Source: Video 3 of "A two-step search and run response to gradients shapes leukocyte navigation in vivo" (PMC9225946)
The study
The authors wound living, anaesthetised zebrafish larvae and film how neutrophils move in response, relating cell motion to the actin cytoskeleton inside the cells.

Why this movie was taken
To track actomyosin movement inside one neutrophil in a 3-day-old Tg(actb1:myl12.1-eGFP) larva after its tail fin was cut with a scalpel. Myosin-II-GFP (grey) binds actin filaments. Spinning-disk confocal, within 1-2 h of wounding. A: the cell with segmented outline (red) and velocity vector (white arrow). B: the same cell with its own displacement subtracted, so it stays in place. C: red vectors of Myosin-II flow, from particle image velocimetry; only vectors pointing roughly opposite to cell motion were kept. D: heatmap of flow speed; no colour scale is printed, presumably blue slow to red fast. The wound is not marked. Frames 1.93 s apart; the clock (min:s) runs from 00:00 to 04:45. Scale bar 10 µm.

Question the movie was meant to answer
Can Myosin-II flow be seen and measured inside a neutrophil moving in living tissue, and how does it relate, if at all, to the cell's speed and turning?

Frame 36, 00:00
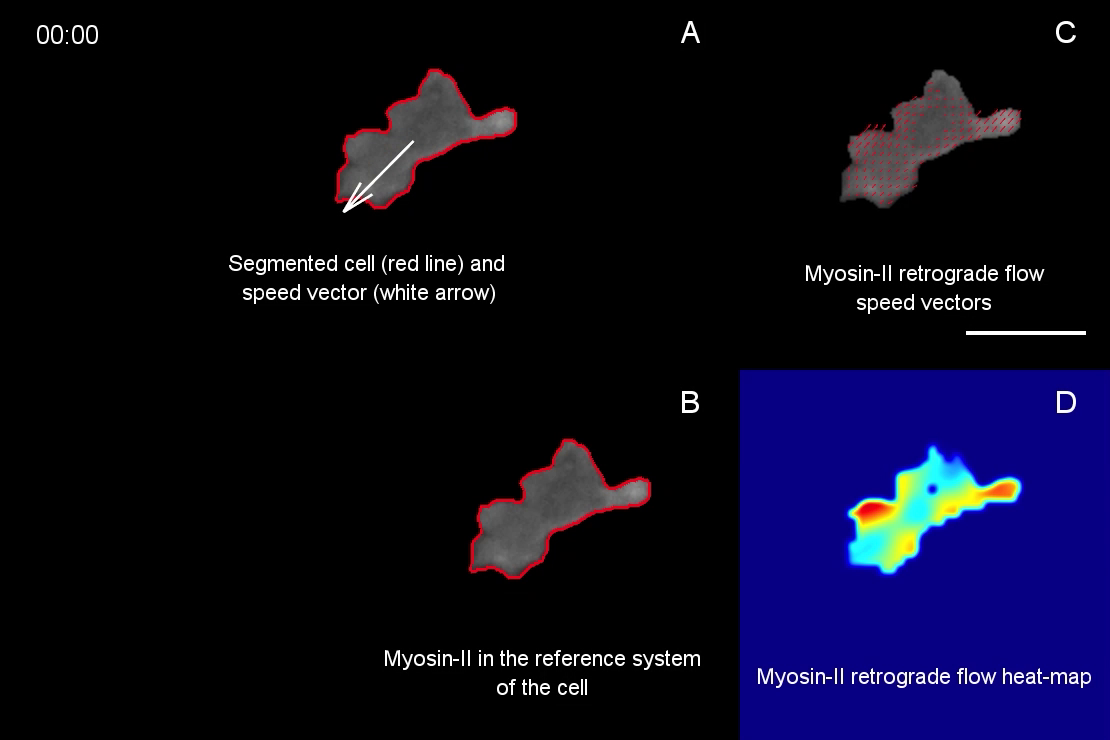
This neutrophil is already polarised and crawling through living fin tissue, with a broad, lobed front leading along its velocity vector and a narrow tail, probably the uropod, trailing behind. In migrating leukocytes generally, actin polymerises at the front and pushes the membrane forward, while Myosin-II pulls on actin filaments, drawing the network rearward and squeezing in the tail. Where the network grips its surroundings through adhesions or friction, that rearward flow can drive the cell forward, and uneven flow could help steer it.

Myosin-II-GFP is spread through most of the cell body and is modestly brighter in the tail knob, consistent with contractile motor gathering at the rear, though local cell thickness could contribute. Measured rearward flow is uneven: it appears fastest in the tail and along one flank of the front, and slower through much of the body. Because only vectors opposing cell motion were kept, their shared direction is not independent evidence of retrograde flow. With the cell's displacement subtracted, material held still in the tissue would also seem to slide backward.

The experiment asks whether these flow patterns shift as the cell changes speed or turns. One frame cannot settle that, and the unmarked wound leaves open whether this heading is toward it.

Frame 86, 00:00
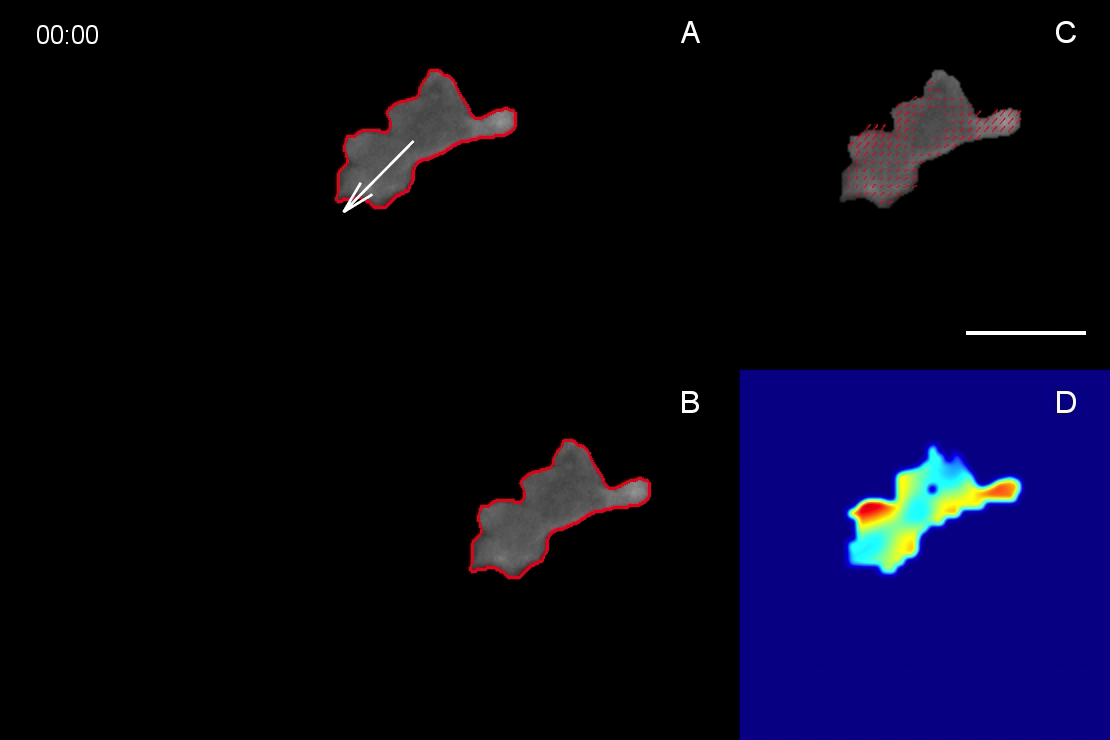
The neutrophil has not moved on from the first moment: the clock still reads 00:00, and its outline, velocity vector, Myosin-II-GFP distribution and flow map are all unchanged. This is the same instant held on screen, so the still shape does not mean that the cell paused or that its actomyosin flow is steady.

One detail matters for reading the flow later. The small spot of apparent near-zero flow in the rear half of the cell body, and the low values at the tip of the side lobe there, need not mean that Myosin-II is stationary. Motion in other directions was filtered out, so these places may simply lack a retained rearward vector. Whether the fast zones in the tail and front flank persist or shift as the cell advances remains to be seen.

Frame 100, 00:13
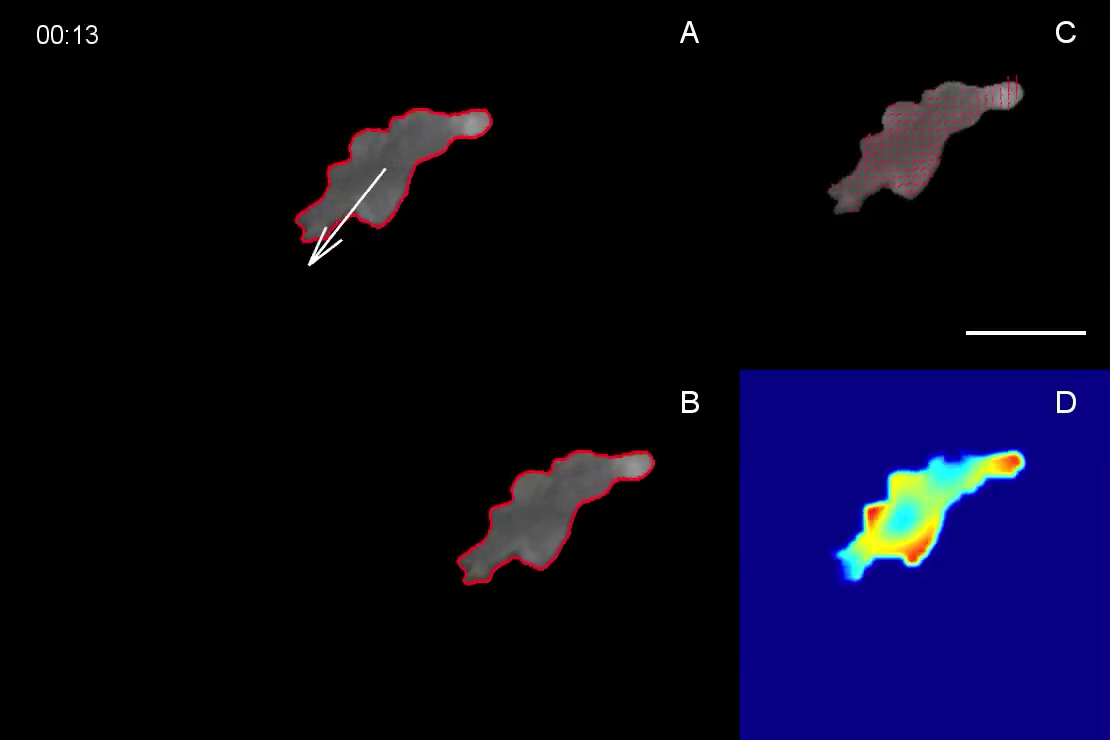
The neutrophil pulls its mass into one direction as it advances about 3 µm in 13 s. Its rear side lobe is absorbed within 5 s, while the broad front resolves into a narrow leading protrusion and a blunter lobe that falls behind. The front outpaces the tail, so the cell elongates. Local actin growth probably drives the leading protrusion, with cortical contraction retracting the side lobe.

The tail knob becomes brighter in Myosin-II-GFP, suggesting motor build-up at the rear, although a compacting, thicker tail would look similar. Measured flow weakens first, then strengthens in the tail and on both flanks behind the leading tip. The tail hardly follows the body sideways, so its flow vectors tilt across the cell; there, and in the trailing front lobe, lagging material probably adds to the apparent flow.

The heading swings slightly, but speed fluctuates without consistently matching flow strength, so no relation is established yet.

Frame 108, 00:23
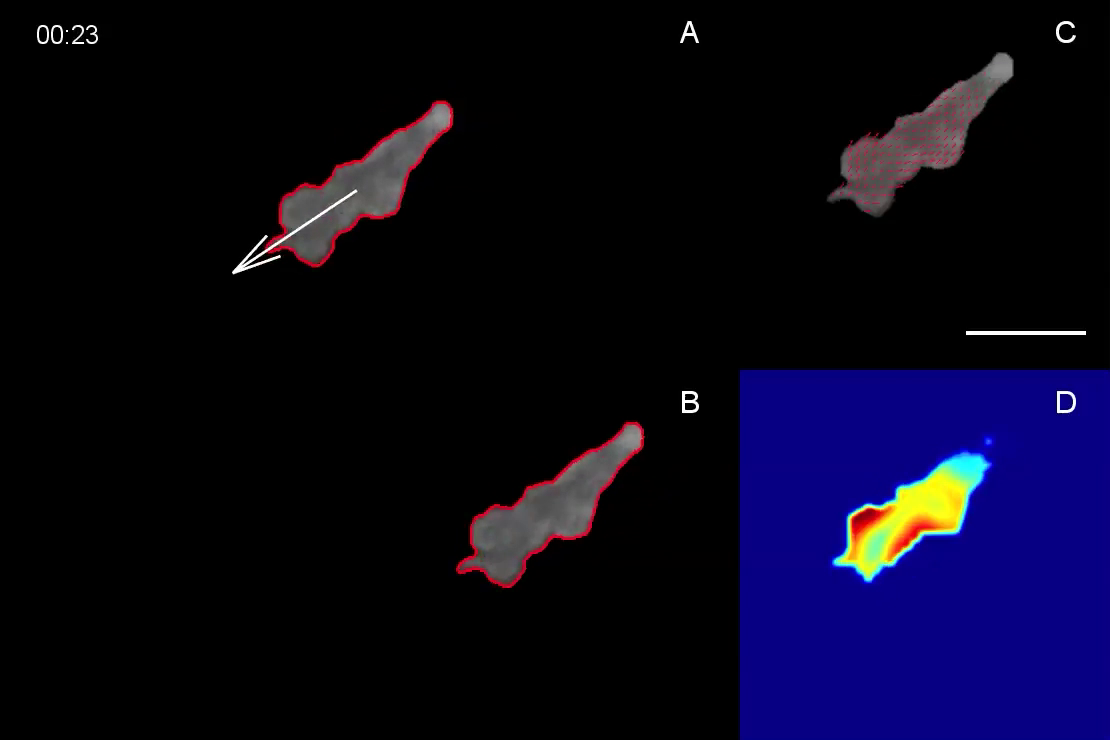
The neutrophil turns about 20° in the first 4 s, speeds up modestly, then holds its new course, moving about 3 µm in 10 s. The narrow leading protrusion widens into two lobes flanking a thin spike, probably through renewed actin-driven protrusion. The tail now keeps pace with the body and swings into line, straightening the bent cell.

As the turn begins, fast measured Myosin-II flow disappears from the tail and strengthens around the older side lobe on the outside of the turn, as that lobe falls back along the body. Once the heading has settled, a second fast zone appears at the base of the new front lobe on the opposite flank. Flow and speed therefore rise roughly together here, but the second zone follows the turn and cannot have started it. The lost tail flow supports the earlier suspicion that tail lag inflated it: a catching-up tail yields few rearward vectors, even though it may still be contracting.

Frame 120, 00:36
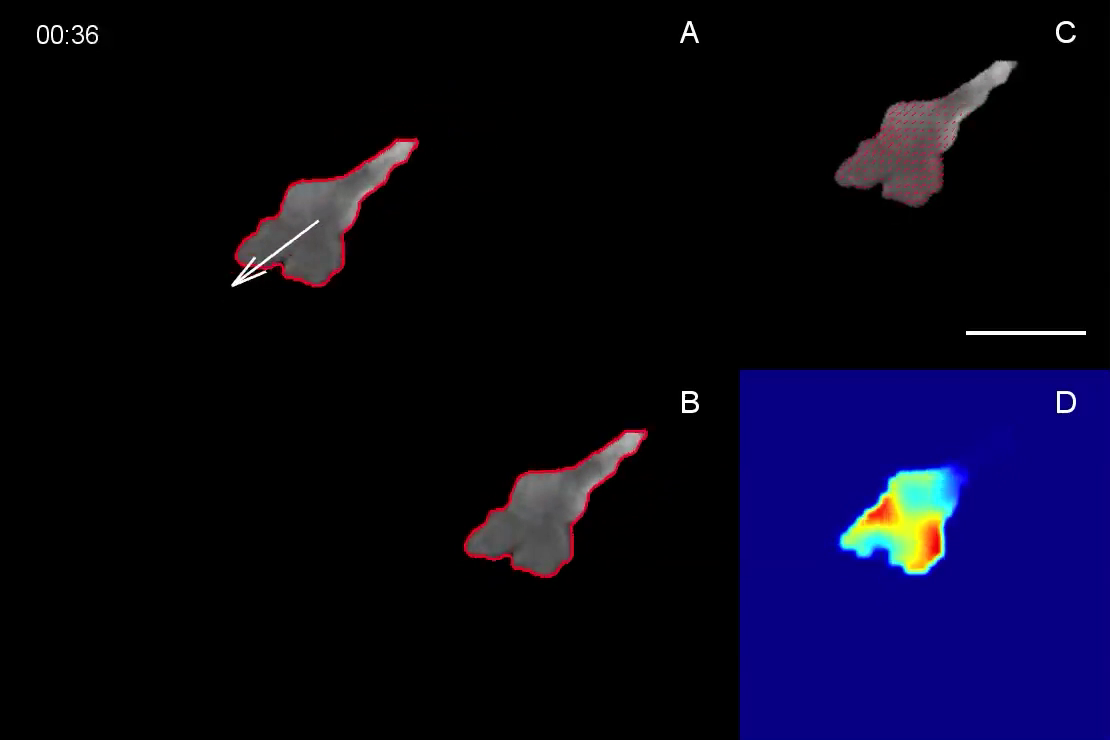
The neutrophil speeds up briefly, then slows, covering about 4 µm in 13 s while its heading swings roughly 10° and largely returns. It also becomes more compact: the older side lobe is absorbed into the body by about 00:32, and the front spike widens into a lobe separated by a cleft from its neighbour. Local actin assembly probably builds both lobes, perhaps around an obstacle, though none is visible.

Myosin-II-GFP brightens along the flank where the side lobe disappeared and in the tail, which narrows and sharpens. This fits cortical contraction pushing contents forward, although the bright edge could partly be cortex folding together.

Measured flow is fast and widespread during the quicker phase, then shrinks to two patches on opposite flanks of the front. This supports a rough speed–flow association, but not causation, since slower cell displacement also reduces apparent backward sliding. The tail is brightest yet has almost no retained flow, so Myosin-II abundance alone does not predict measured rearward flow.

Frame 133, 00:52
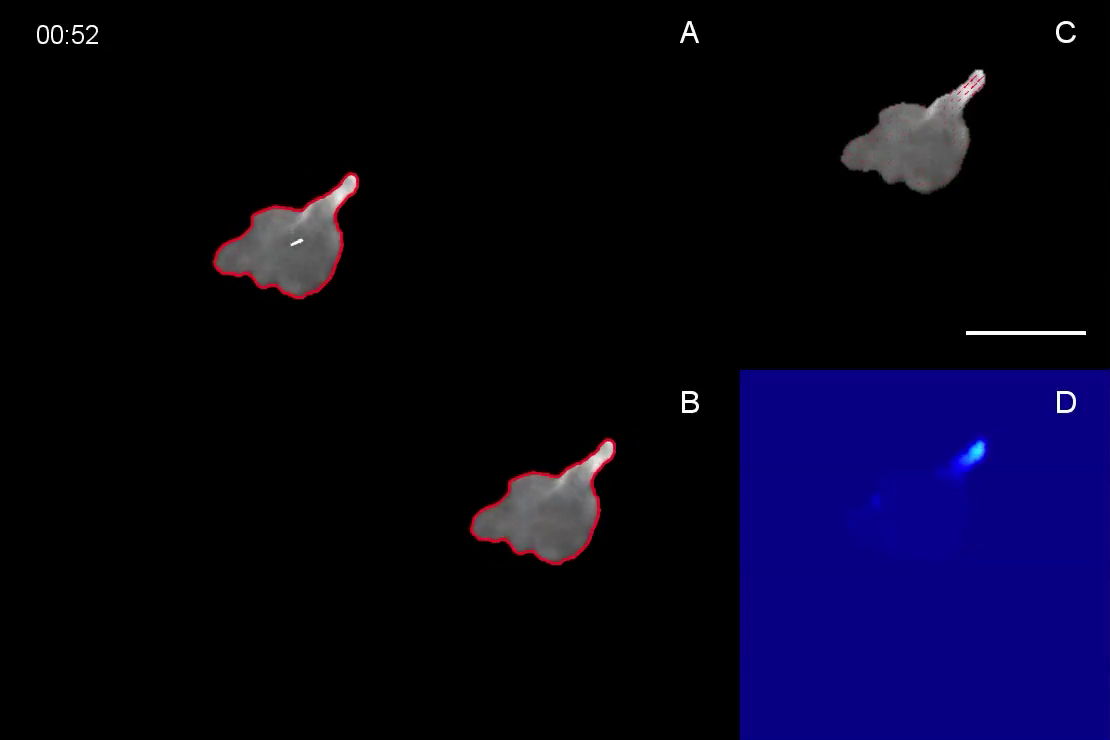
The neutrophil surges briefly, then almost stops: its speed peaks near 20 µm/min at 00:40 and falls below 3 µm/min by 00:50. The front gains only about 2 µm while the tail tip is drawn in about 6 µm, so the cell shortens from roughly 18 to 14 µm. The front cleft fills and the body rounds up, suggesting that rear retraction outlasts leading-edge advance, probably through Myosin-II contraction. Myosin-II-GFP brightens at the tail neck, then throughout the shortened tail, although compaction could contribute.

Measured flow is strongest along one flank near the speed peak, then fades across the body as the cell stalls. This strengthens the speed–flow association, but reduced apparent backward sliding would produce the same pattern. That one-sided flow brings no sustained turn, so flow asymmetry alone does not predict steering here. The last drop, at 00:52, is a different matter: speed hardly changes from 00:50, but the tiny residual displacement now points backward, so the direction filter rejects most of the vectors it had kept. The near-blank body does not show that Myosin-II stopped, and the flow left in the tail cannot be called retrograde.

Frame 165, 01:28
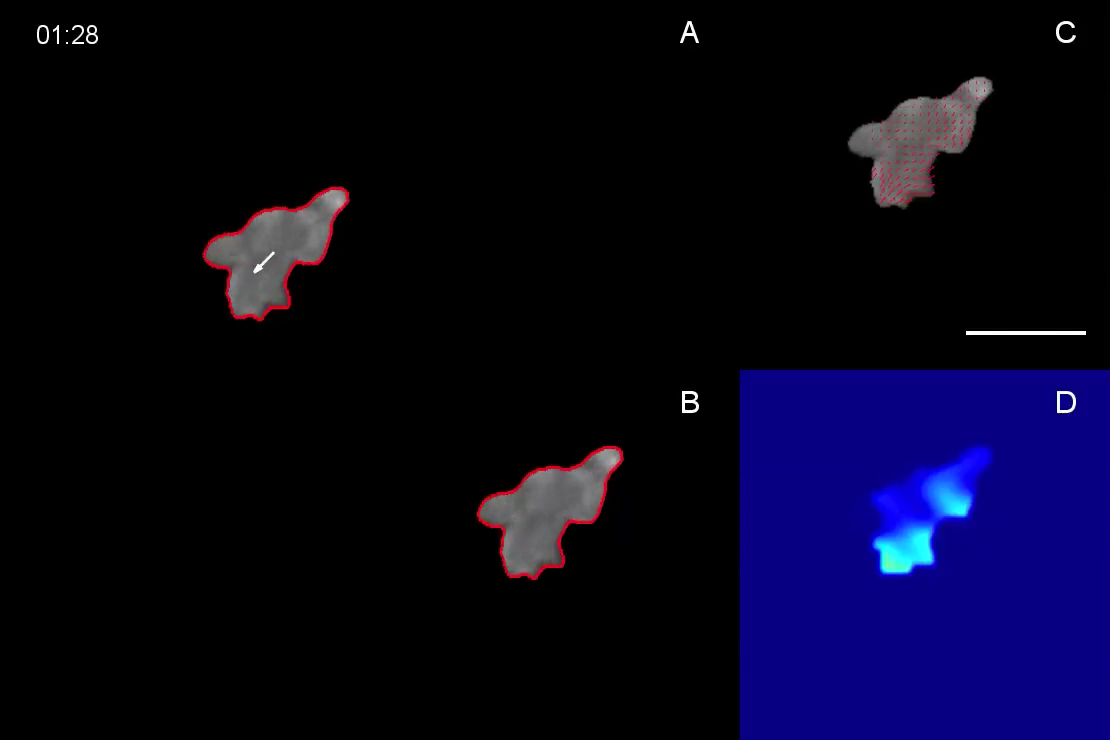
The neutrophil opens a second front. While its speed is low, a small bud forms on its flank by about 01:03 and grows into a lobe, and the old leading tip, barely advancing, is left beside it. The heading swings from one side of the old axis to the other, then settles between the two fronts. Actin assembly probably starts the lobe, with the body's contents then moving in as the rear flank narrows.

The tail hardly moves, and its Myosin-II-GFP fades as it becomes blunter, probably through motor dispersal or loosening of the compacted rear.

Early flow crosses the body near the bud, but fast flow first builds in the rear body. It reaches into the lobe from about 01:17 and strengthens there by 01:22, near the speed peak of about 8 µm/min. At 01:26 the cell almost stops and its residual displacement points backward, which briefly empties the flow map through the direction filter. By 01:28 the lobe has stopped extending and speed has only half recovered, yet the lobe's flow is its strongest so far. Displacement subtraction alone would predict weaker flow, so this supports rearward movement within the lobe, either genuine retrograde flow or the start of its retraction.

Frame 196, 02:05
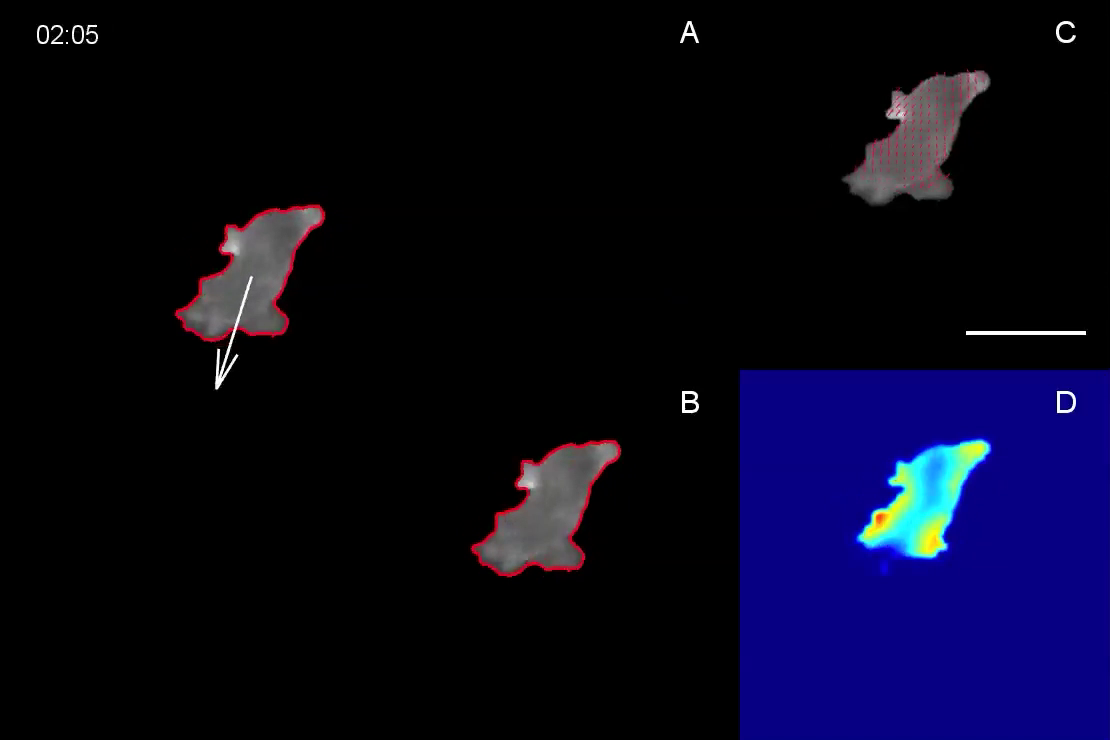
The neutrophil holds two rival fronts and takes about 30 s to choose between them. Its newer lobe narrows while the heading swings back to the old tip, which enlarges until about 01:48. The newer side then broadens, a cleft opens between the two, and by 02:05 the old tip has shrunk to a stub. The cell is then streamlined behind one wide front, moving about 15 µm/min, as fast as at any moment in this interval. Probably actin growth shifted sides, while contraction withdrew the loser; the stub's bright Myosin-II-GFP fits this, though compaction could add signal.

The strong flow that persists in the newer lobe until about 01:36, while the lobe narrows, is probably partly the lobe retracting.

At 01:53, flow is fastest in the old tip although the heading has already left it, so a flow peak need not mark the winning front. As speed rises, flow strengthens almost cell-wide, peaking on both front flanks. Displacement subtraction inflates this overall, but a uniform offset cannot create those local peaks.

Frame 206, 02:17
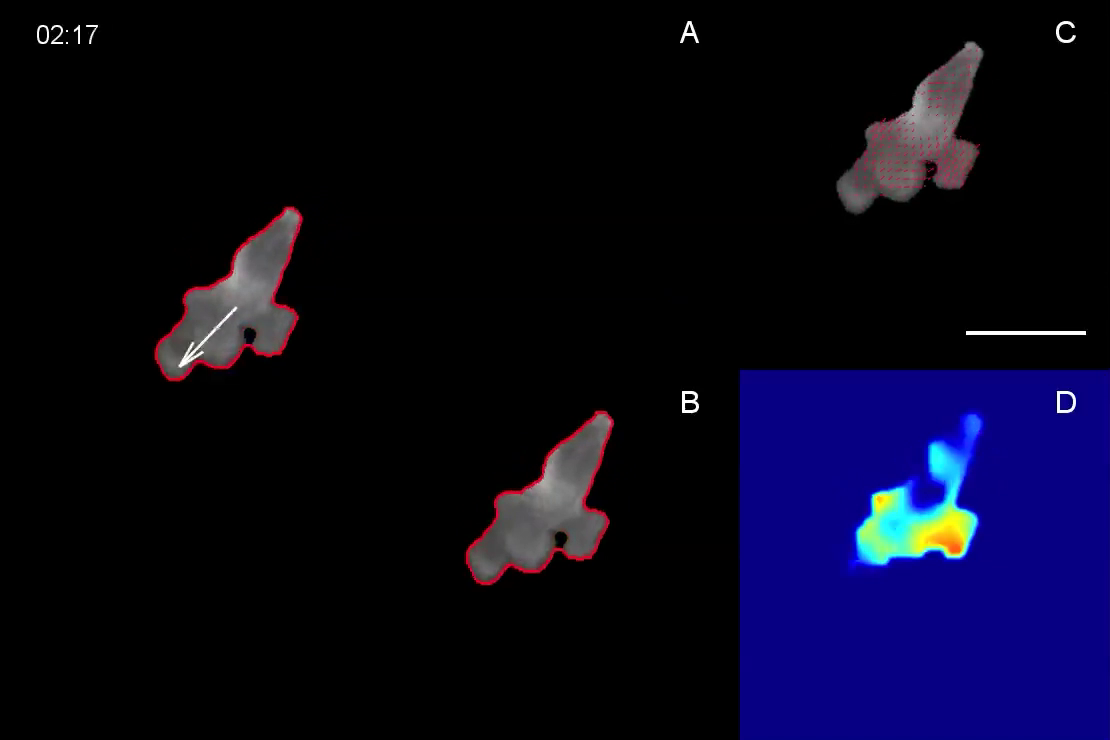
The neutrophil splits its wide front around a point that stays fixed in the tissue, then commits to one side. A cleft deepens to about 3 µm until the flanking lobes meet or overlap beyond it, leaving a small gap. This suggests an unlabelled obstacle, though none is visible. One lobe extends about 4 µm, probably by actin assembly; the other stops advancing by about 02:11 and is left beside the body. Heading swings roughly 25° toward the winner, mostly after 02:13, as speed drops by nearly a third. The tail swings into line and tapers.

The old stub is absorbed by 02:11, and Myosin-II-GFP then brightens across the neck behind the front, consistent with contraction there or with compaction.

Flow peaks on both front flanks before the main turn, strongest in the losing lobe, then weakens as the cell slows. Fast flow on the outside of a turn also occurred around 00:17, but this lobe's standstill inflates it after 02:11. The bright neck includes a near-zero patch, so Myosin-II level again does not predict measured flow.

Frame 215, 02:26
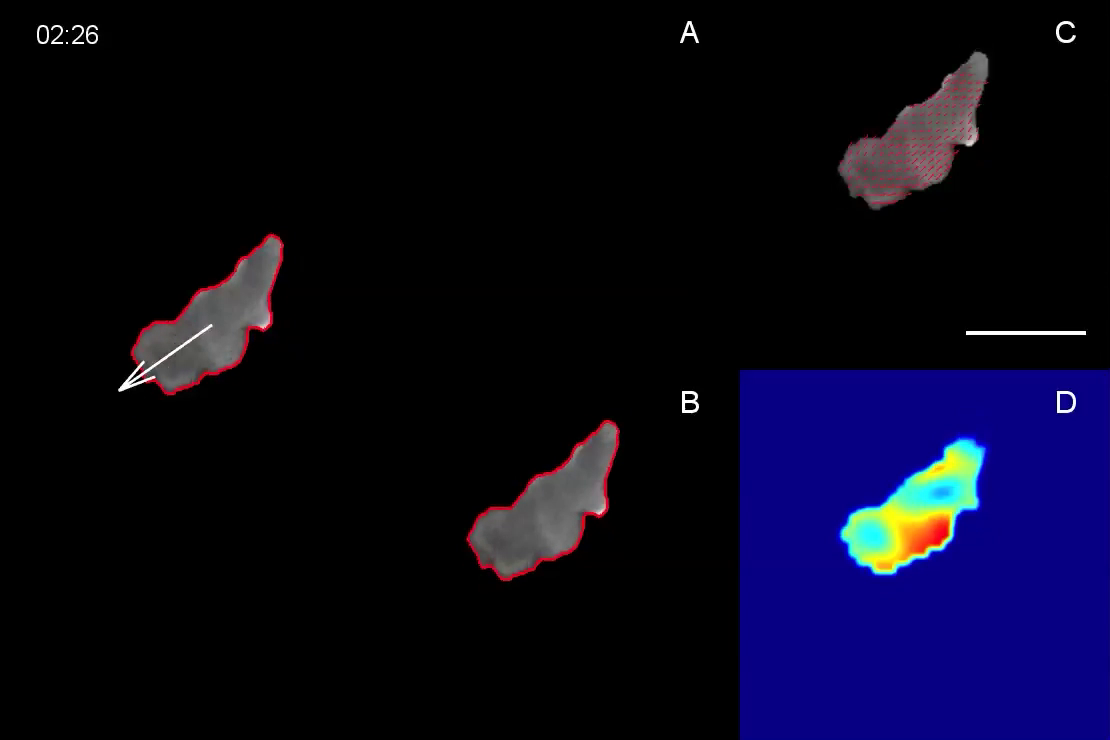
The neutrophil pulls free of its losing lobe and accelerates along one route. The cleft opens but its apex stays put in the tissue, strengthening the case for an unlabelled obstacle. The trapped lobe shrinks to a stub by 02:24, then to a small tip at the tail base with intense Myosin-II-GFP, consistent with contractile withdrawal, though compaction could add signal.

The front broadens by 02:22, probably through actin assembly, while the tail lags; speed nearly doubles by 02:24, then falls by about a quarter as the tail is drawn in. The bright neck fades before the speed peak, so motor brightness there does not track speed.

Flow strengthens across most of the cell with speed, then concentrates on the body flank just ahead of the cleft. That flank barely moves in the tissue, so snagging may inflate its flow. The bright stub shows only modest flow, and the heading wobbles without a sustained turn: neither Myosin-II level nor one-sided flow is a reliable predictor here.

